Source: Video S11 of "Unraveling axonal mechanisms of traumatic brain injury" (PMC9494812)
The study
The authors grow human neurons, differentiated from H9-derived neural stem cells, in microfluidic chambers where only axons cross a flow channel. A syringe pump drives fluid across the axons to mimic traumatic injury, and the immediate response of the axons is examined.

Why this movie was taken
It is part of the axonal transport experiments. Neurons carry lentiviral Mito-GFP, which labels mitochondria (shown in greyscale, 63x objective). Single panel. Red balls are particles tracked in IMARIS; coloured lines are their tracks, coloured by time (bar at lower right). The usual protocol is basal flow (10 µL/min) for about 30 s, injury flow (100 µL/min) for 90 s, a brief flow reversal, then basal flow again. The frames shown carry no stage labels, clock or scale bar, and the direction of the cell bodies is not marked. The caption gives 2 frames per second, but the methods say 1 for Mito-GFP, so timing is uncertain.

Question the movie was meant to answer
How do mitochondria in the axon move before, during and after the injury flow?

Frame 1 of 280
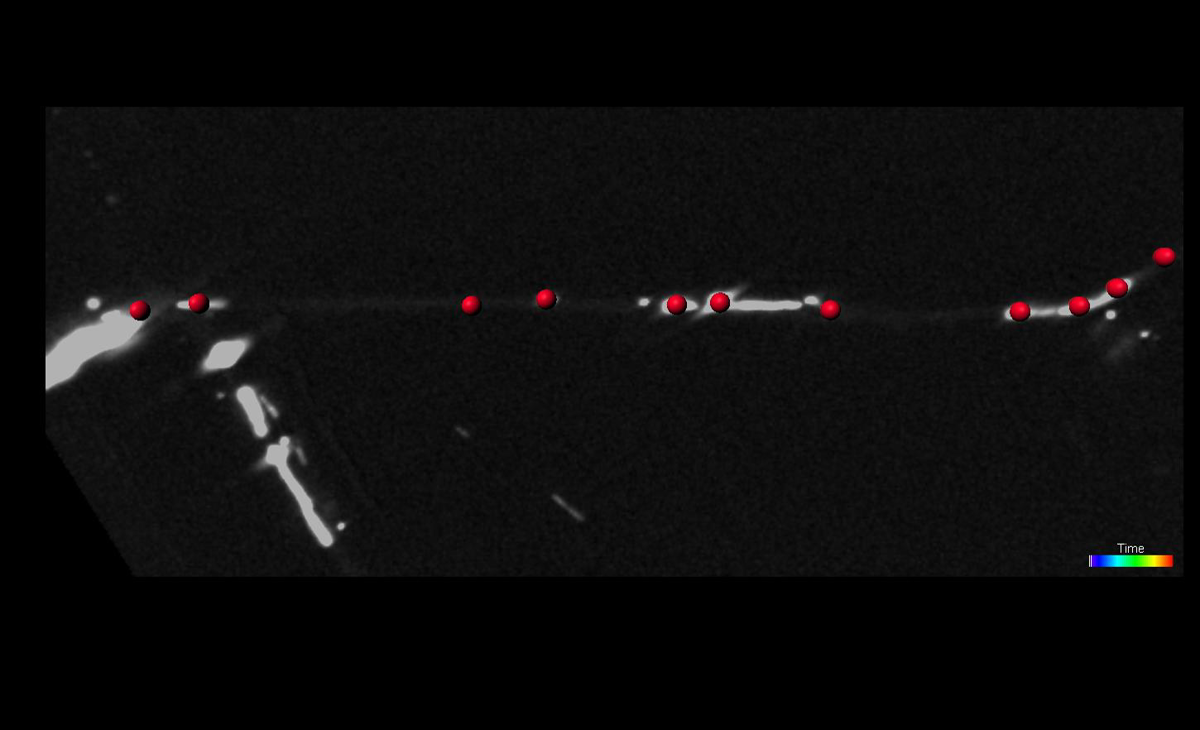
A human axon stretches nearly straight across the flow channel, its mitochondria spread out singly and in clusters with long, nearly empty stretches between them. Only Mito-GFP is seen, so the axon itself is little more than a faint line joining them. Some mitochondria are short dots and others are elongated rods lying along the axon, or several packed end to end, which this resolution cannot separate. The much brighter bodies on the neighbouring processes, one thick and one branching away at an angle, are probably dense mitochondrial accumulations or strongly expressing neurites; their saturated signal hides individual organelles.

In axons generally, kinesin-1 carries mitochondria outward along microtubules and dynein carries them back, through Miro and TRAK adaptors, while many stay docked where ATP and calcium buffering are needed. Injury flow could disturb this by bending the axon, damaging microtubules, or letting in calcium, which can arrest mitochondria through Miro. Alternatively, drag could simply displace the whole axon, carrying its mitochondria with it.

Eleven particles are marked, most on this axon, but none has a track yet, so which are moving is unknown. The axon shows no obvious beading or break, consistent with the basal stage before injury. With the cell bodies unmarked, anterograde and retrograde cannot be assigned.

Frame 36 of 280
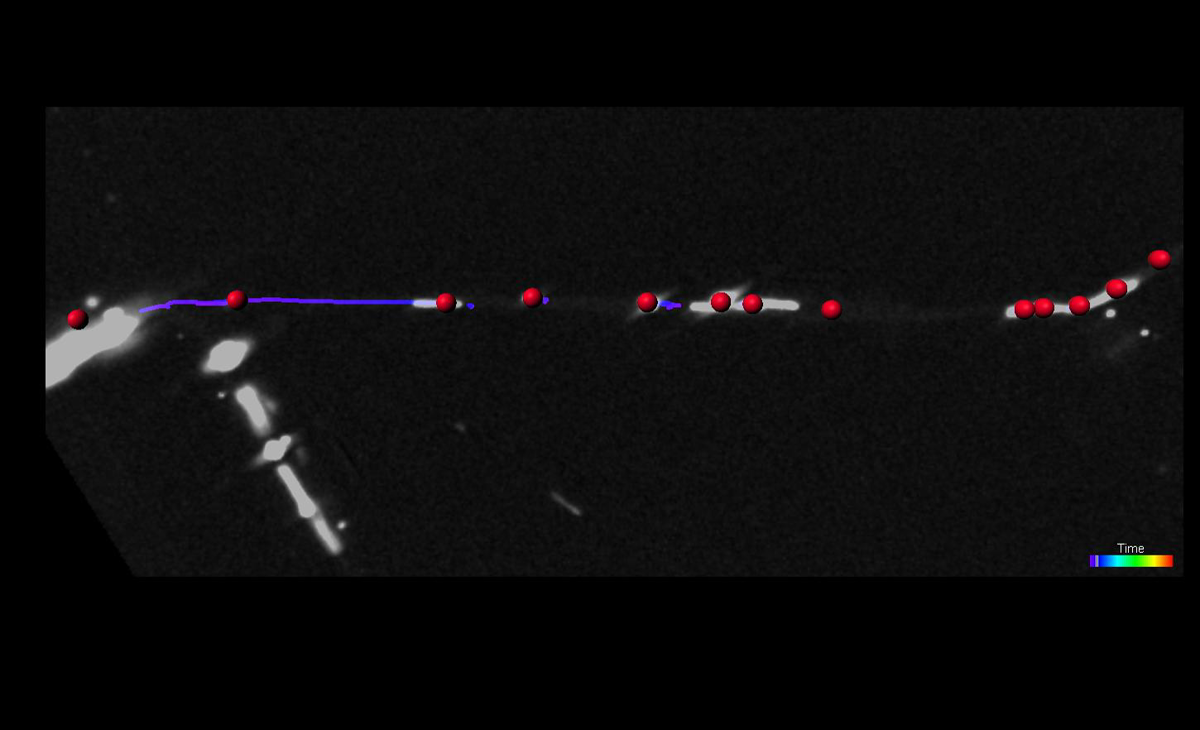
Motor-driven transport is now visible in this axon, and it involves only a minority of its mitochondria. One rod leaves the region beside the thick neurite and glides through the nearly empty stretch toward the central cluster without an obvious stop. A second particle follows the same path but lingers partway and then resumes, while most particles at the far end barely move. Near the central cluster, two particles creep slightly the opposite way.

Because neighbours move independently, drag on the whole axon cannot explain these runs. Microtubule motors, kinesin or dynein, are the likely drivers, with the quiet mitochondria probably docked. Polarity is still unknown, so the motor cannot be named.

In the branching neurite, a long bright rod separates from the body beside it, probably sliding away, although fission is possible. A brief early blur at the centre reflects lost focus, not swelling. The axon stays continuous, consistent with basal flow, but timing is uncertain.

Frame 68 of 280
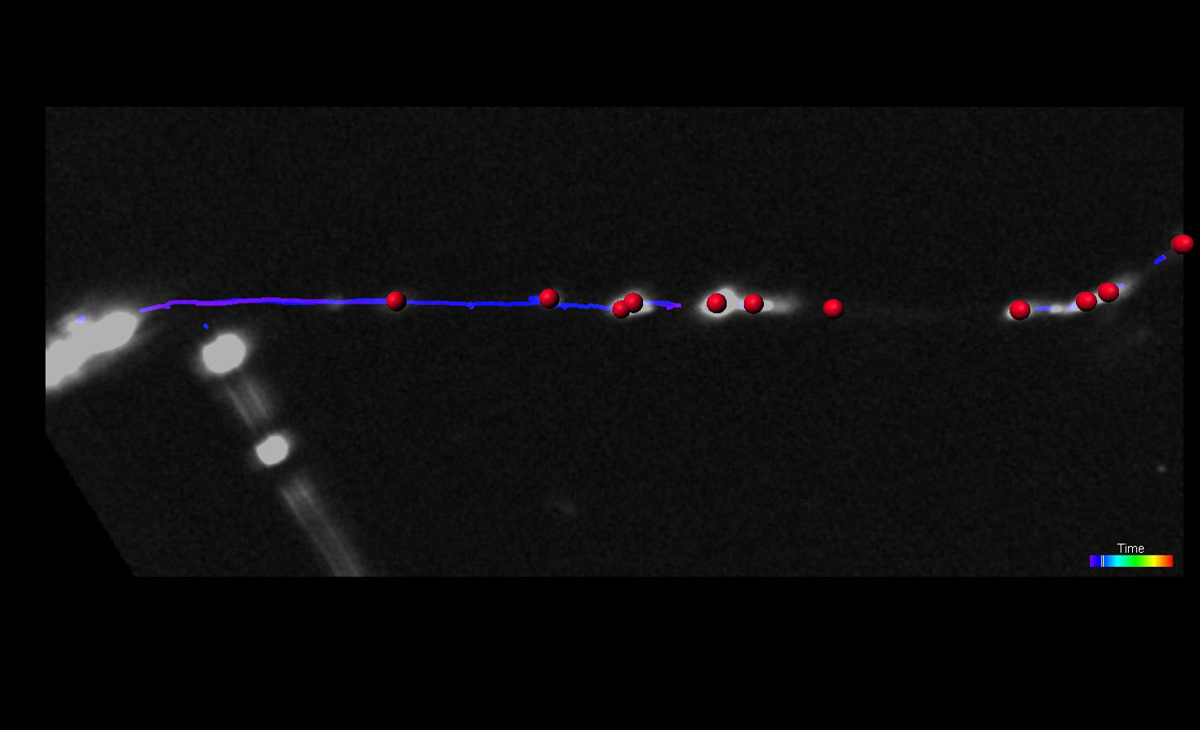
Motor-driven transport continues along this axon, so whatever flow it feels has not stopped it. The leading rod crosses the rest of the nearly empty stretch, passes a mitochondrion that barely shifts, and reaches another beside the central cluster, where docking or fusion cannot yet be judged. Behind it, the lingering particle pauses again, then glides off in the same direction. A third, fainter mitochondrion that emerged from beside the thick neurite follows. Such independent starts and pauses are typical of mitochondria switching between motor-engaged and anchored states, probably on the same microtubule array, but polarity remains unknown. The central and far clusters stay largely in place.

In the branching neurite, the rods fade into parallel streaks while the bright bodies look rounder, and the central cluster later blurs too. This mainly reads as lost focus, not mitochondrial fragmentation or swelling. The neurites may be lifting or bending as flow changes, but focus drift is equally possible. The axon shows no sideways bowing, so injury onset cannot be claimed.

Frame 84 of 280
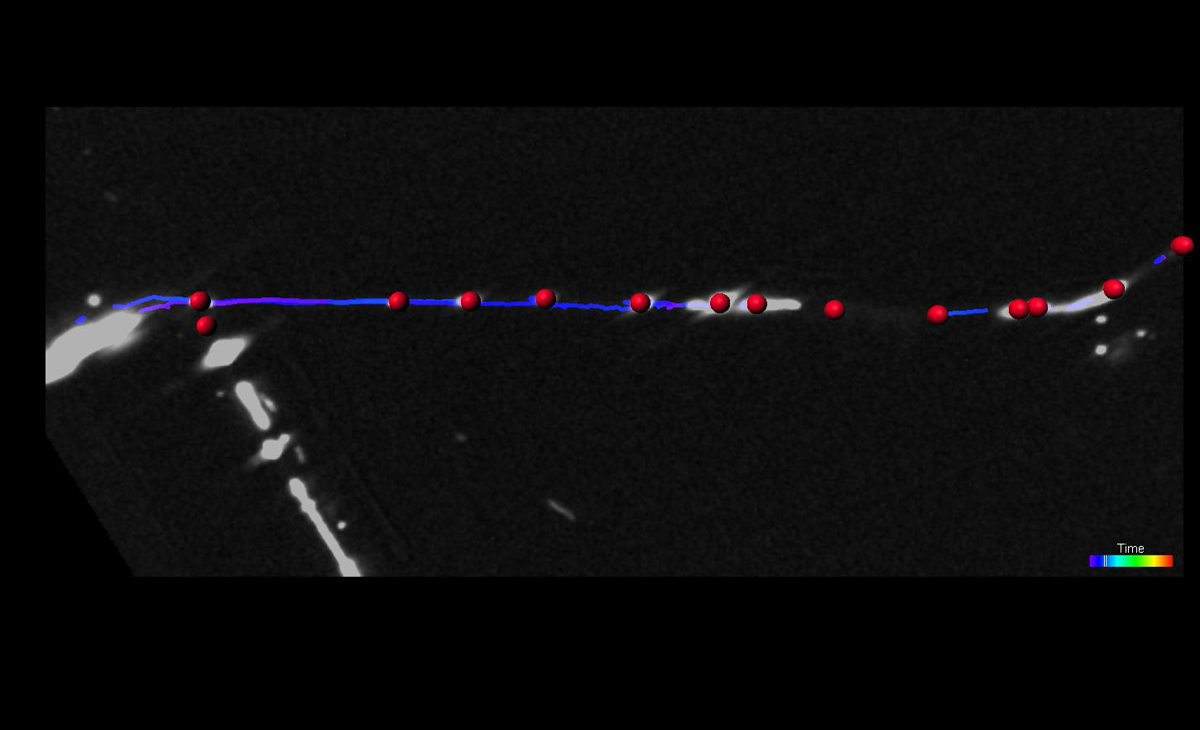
Transport in this axon now clearly runs both ways. A rod that lay beside the thick neurite starts moving and joins the route taken by its predecessors, outpacing the two already ahead of it, one of which rests before moving off again. The more advanced of these reaches a stationary particle, where their markers merge; contact or overlap is all that can be claimed. At the central cluster, one particle of the earlier pair moves on into the cluster, so lasting fusion between them is unlikely. Meanwhile a faint particle leaves the far cluster and creeps the opposite way.

Opposite runs past stationary mitochondria argue further against drag. Axonal microtubules usually share one polarity, so kinesin and dynein are probably both active, although which drives which direction remains unknown.

Focus returns with the branching neurite's rods elongated and in place, confirming that the earlier blur was neither fragmentation nor lasting displacement. The axon stays straight, with no sign of injury.

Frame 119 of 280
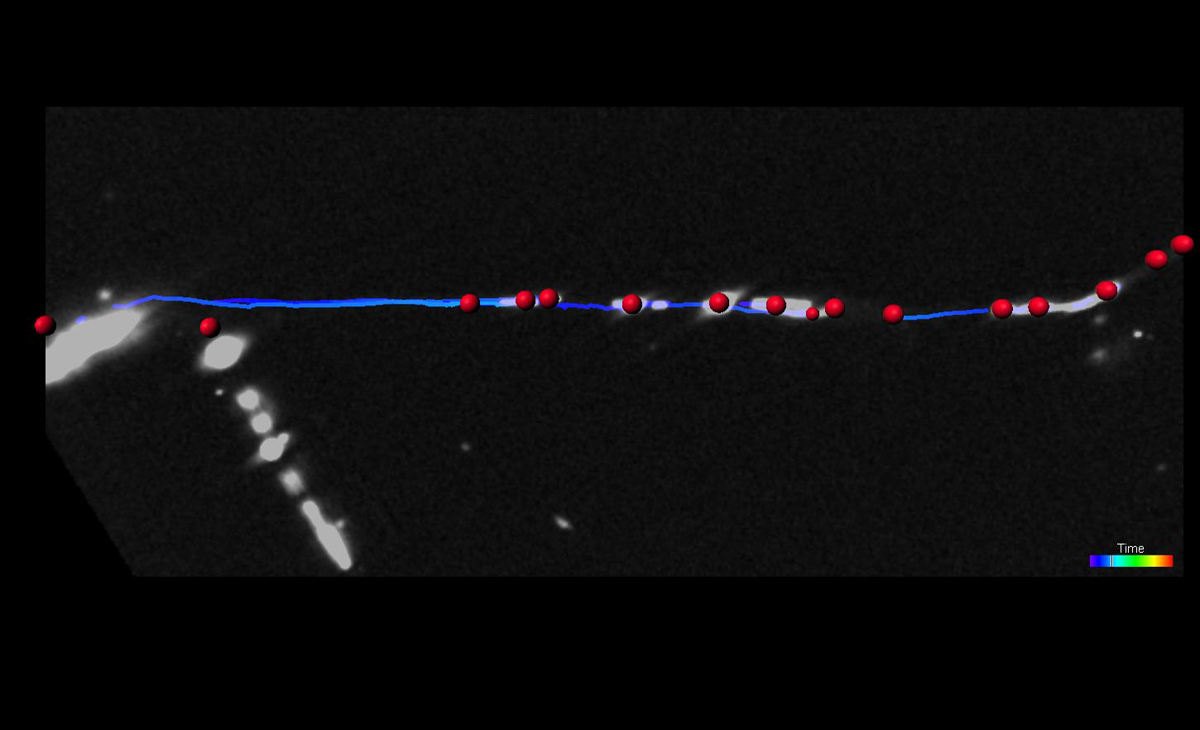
Mitochondria in this axon slow or pause beside two stationary ones, then traffic passes on, so this is stop-and-go transport rather than a standstill. The first arrival draws up against the stationary mitochondrion nearer the central cluster, and within a few frames a body leaves its far side; about ten frames later a second leaves the same way. Both glide on to the edge of the central cluster, and by the end of the interval one body is emerging beyond it. The fast rod from beside the thick neurite sweeps through the empty stretch, slows for several frames beside the other stationary mitochondrion, where a fainter predecessor had also stopped, then advances and nearly stops short of the next. Identities could swap during each overlap, so a pass-through and a hand-over look alike. Local anchoring, such as syntaphilin docking or raised calcium acting through Miro, could cause the pauses; crowding beside a stationary mitochondrion could too.

The opposite-moving particle stalls midway between clusters, while a small one creeps out of the central cluster the other way. This mixture still argues against drag.

In the branching neurite, a short piece separates from the long rod, by fission or by parting of abutting mitochondria. A neighbouring rod beads briefly, recovers, then appears as two round bodies just as the neurite blurs, so defocus is as plausible as injury-like rounding. The axon itself remains straight and unbroken.

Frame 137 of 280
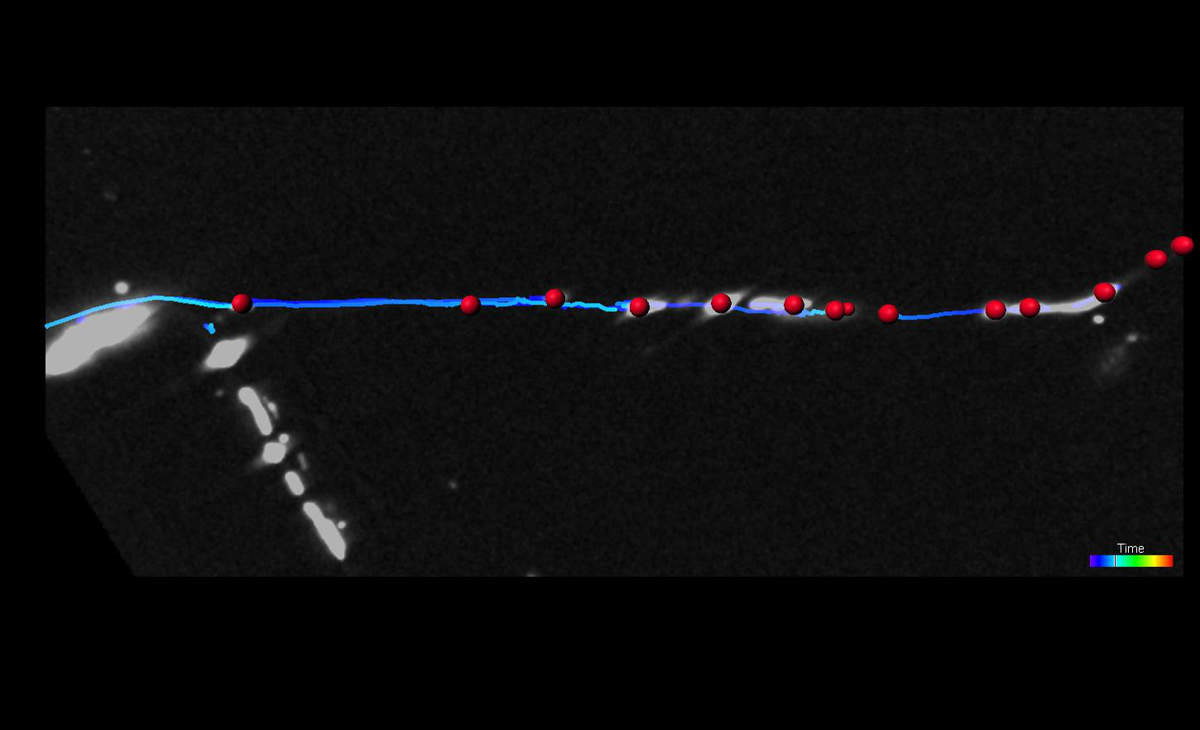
Mitochondrial delivery into this axon continues. A new mitochondrion enters from beyond the thick neurite, follows its flank, rounds the bend and glides into the long empty stretch without a visible stop. Its path suggests that the axon runs alongside that neurite, so earlier arrivals probably passed it rather than coming from it. A sustained run around a bend implies microtubules continuous enough there for motors to follow.

Ahead, one mitochondrion leaves the shared stopping area and closes on the next cluster in steps, until only one marker remains there. Overlap, fusion and tracking loss cannot be distinguished. Another stays behind, and one farther back has not moved, consistent with local anchoring. A small particle passes its neighbour and stops again, although a marker swap is possible. The opposite-moving one remains stalled.

In the branching neurite, the two round bodies pass through blurred streaks and return as one elongated rod, so their rounding was mostly defocus, not lasting fragmentation. The axon remains straight and unbroken, giving no evidence that injury flow has begun.

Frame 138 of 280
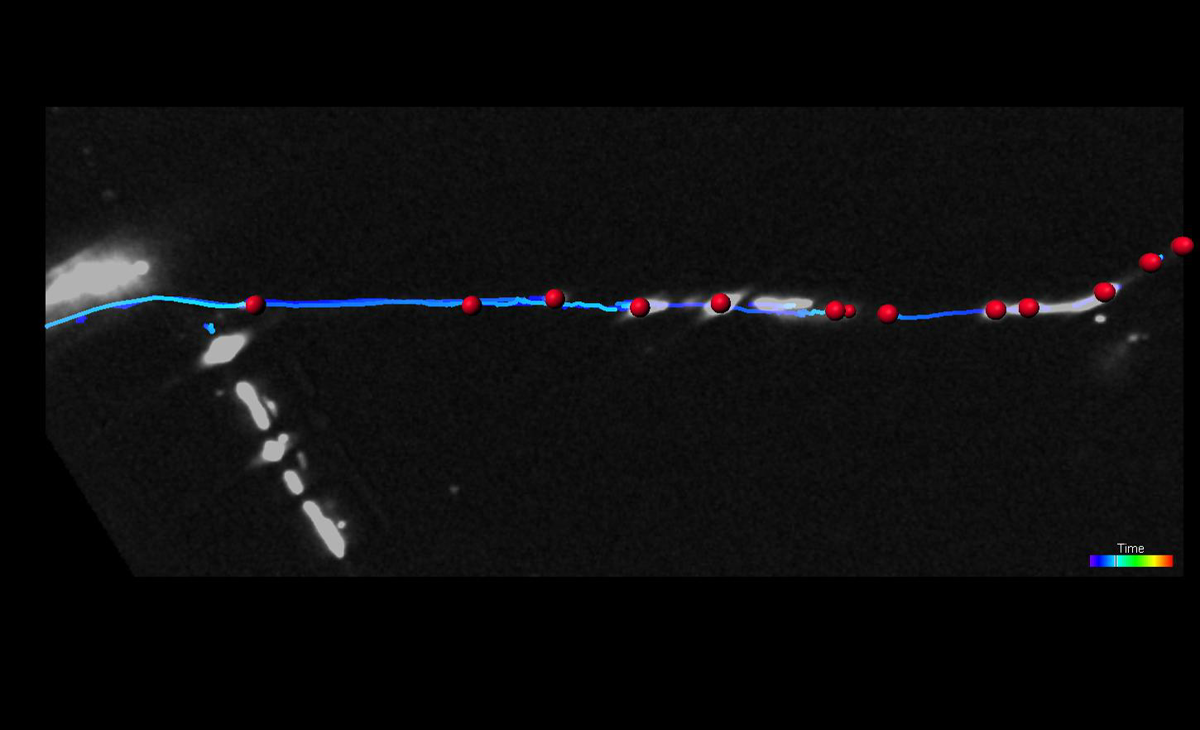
The thick neurite has swung sideways, away from the branching one, within a single frame. Because all its mitochondria shift together and faster than the motor runs seen here, this is probably a mechanical displacement of the process rather than transport. A sudden change in flow is the likely cause, though this could be injury onset, reversal or another step; loss of a local attachment is also possible. Its blurred edge suggests that it also moved in depth.

The response is uneven: the upper mitochondria of the branching neurite shift slightly the same way, its far end hardly moves, and the axon's central clusters hold position. Tension or adhesion probably restrains those regions. The drawn tracks stay where they were, so they cannot show whether the axon's bend moved.

The newly arrived mitochondrion still advances into the empty stretch, so the disturbance has not stopped its transport at once. One cluster marker disappears while its Mito-GFP signal remains, meaning tracking ended, not that mitochondria were lost.

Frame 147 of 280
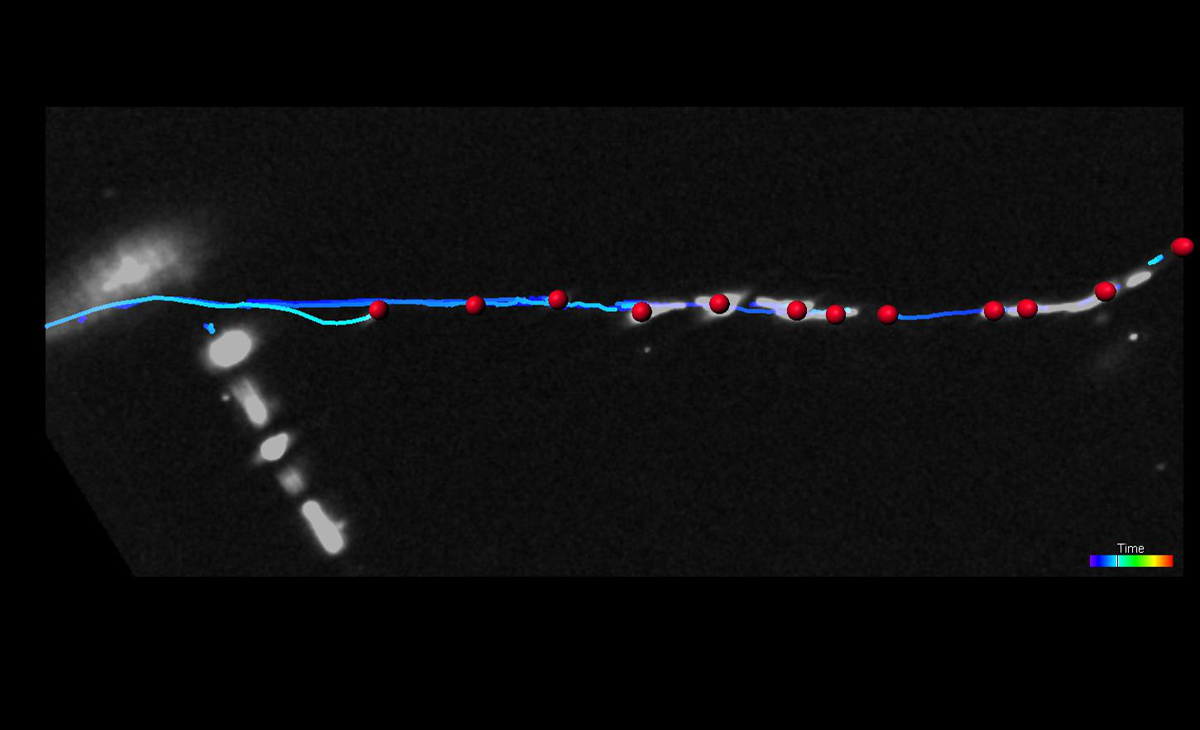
The newly arrived mitochondrion keeps gliding toward the central clusters after the disturbance, so its motor and track still work. Its path now bows off the straight route taken by its predecessors, toward the branching neurite, then returns as it nears the stationary mitochondria, which barely shift. The axon has probably developed a local sideways bend between anchored points, although a second neurite running alongside could give the same detour. Since the thick neurite moved to the opposite side, one uniform push does not readily explain both; slack or altered tension might.

At the far end, an untracked rod-shaped mitochondrion enters and moves inward toward the cluster, against the leader, which favours continued two-way transport over common drag.

The thick neurite stays displaced rather than springing back, then blurs strongly while the branching neurite's bodies broaden and round. Because the central mitochondria remain sharp, those two processes have probably lifted or tilted locally, and swelling need not be invoked. The flow stage remains uncertain.

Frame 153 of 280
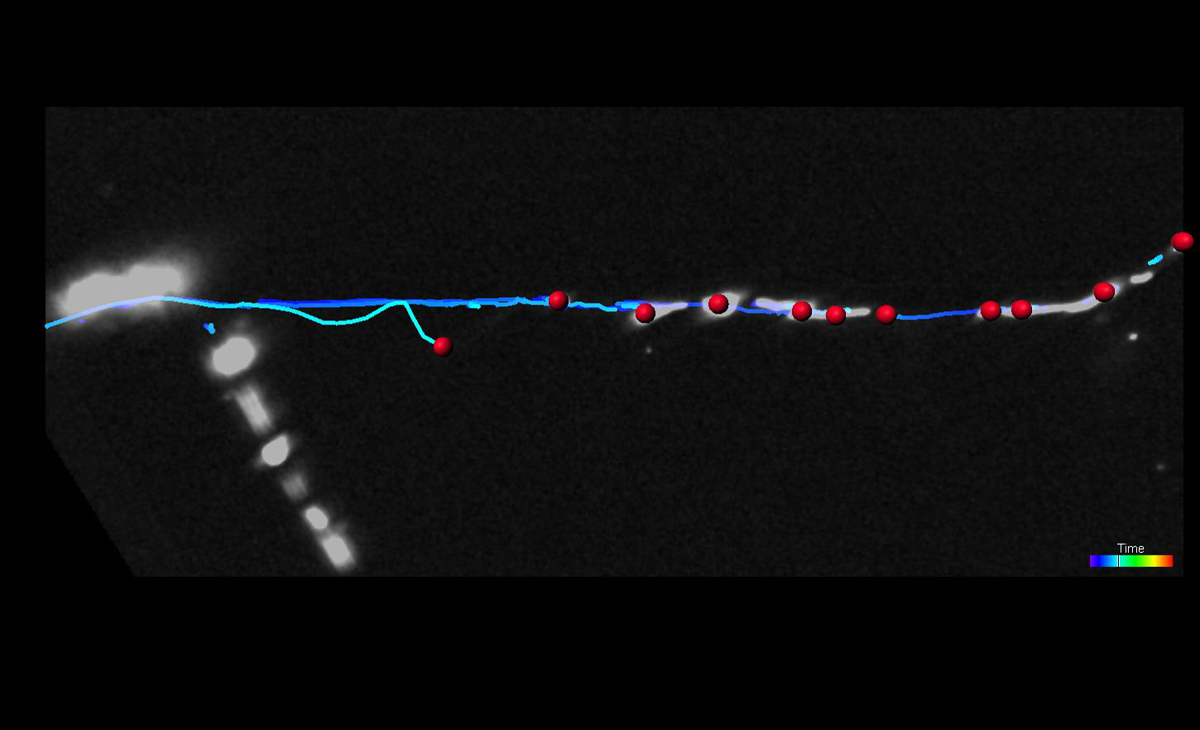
The axon is probably bowing sideways between anchored points. The leading mitochondrion runs straight toward the stationary ones for a few frames, then veers off the shared route toward the branching neurite's side while still advancing. Motors keep mitochondria on microtubules, so the simplest reading is that the axon's free span was displaced and carried its cargo along. The central clusters barely shift, so adhesion or tension seems to hold them. A jump onto a crossing neurite, or a tracking link to another particle, remains possible.

The nearest stationary mitochondrion loses its marker, and no clear Mito-GFP remains there, as expected if the bow moved it or lifted it out of focus; mitochondrial loss need not be invoked.

The thick neurite then swings partway back, sharpening abruptly, so its displacement was at least partly reversible. This same-side movement fits flow loading better than before, but injury onset, reversal or recoil cannot be separated. The branching neurite's last rod appears as two rounded bodies; fission and defocus are both plausible. The far-end rod has stopped making inward progress.

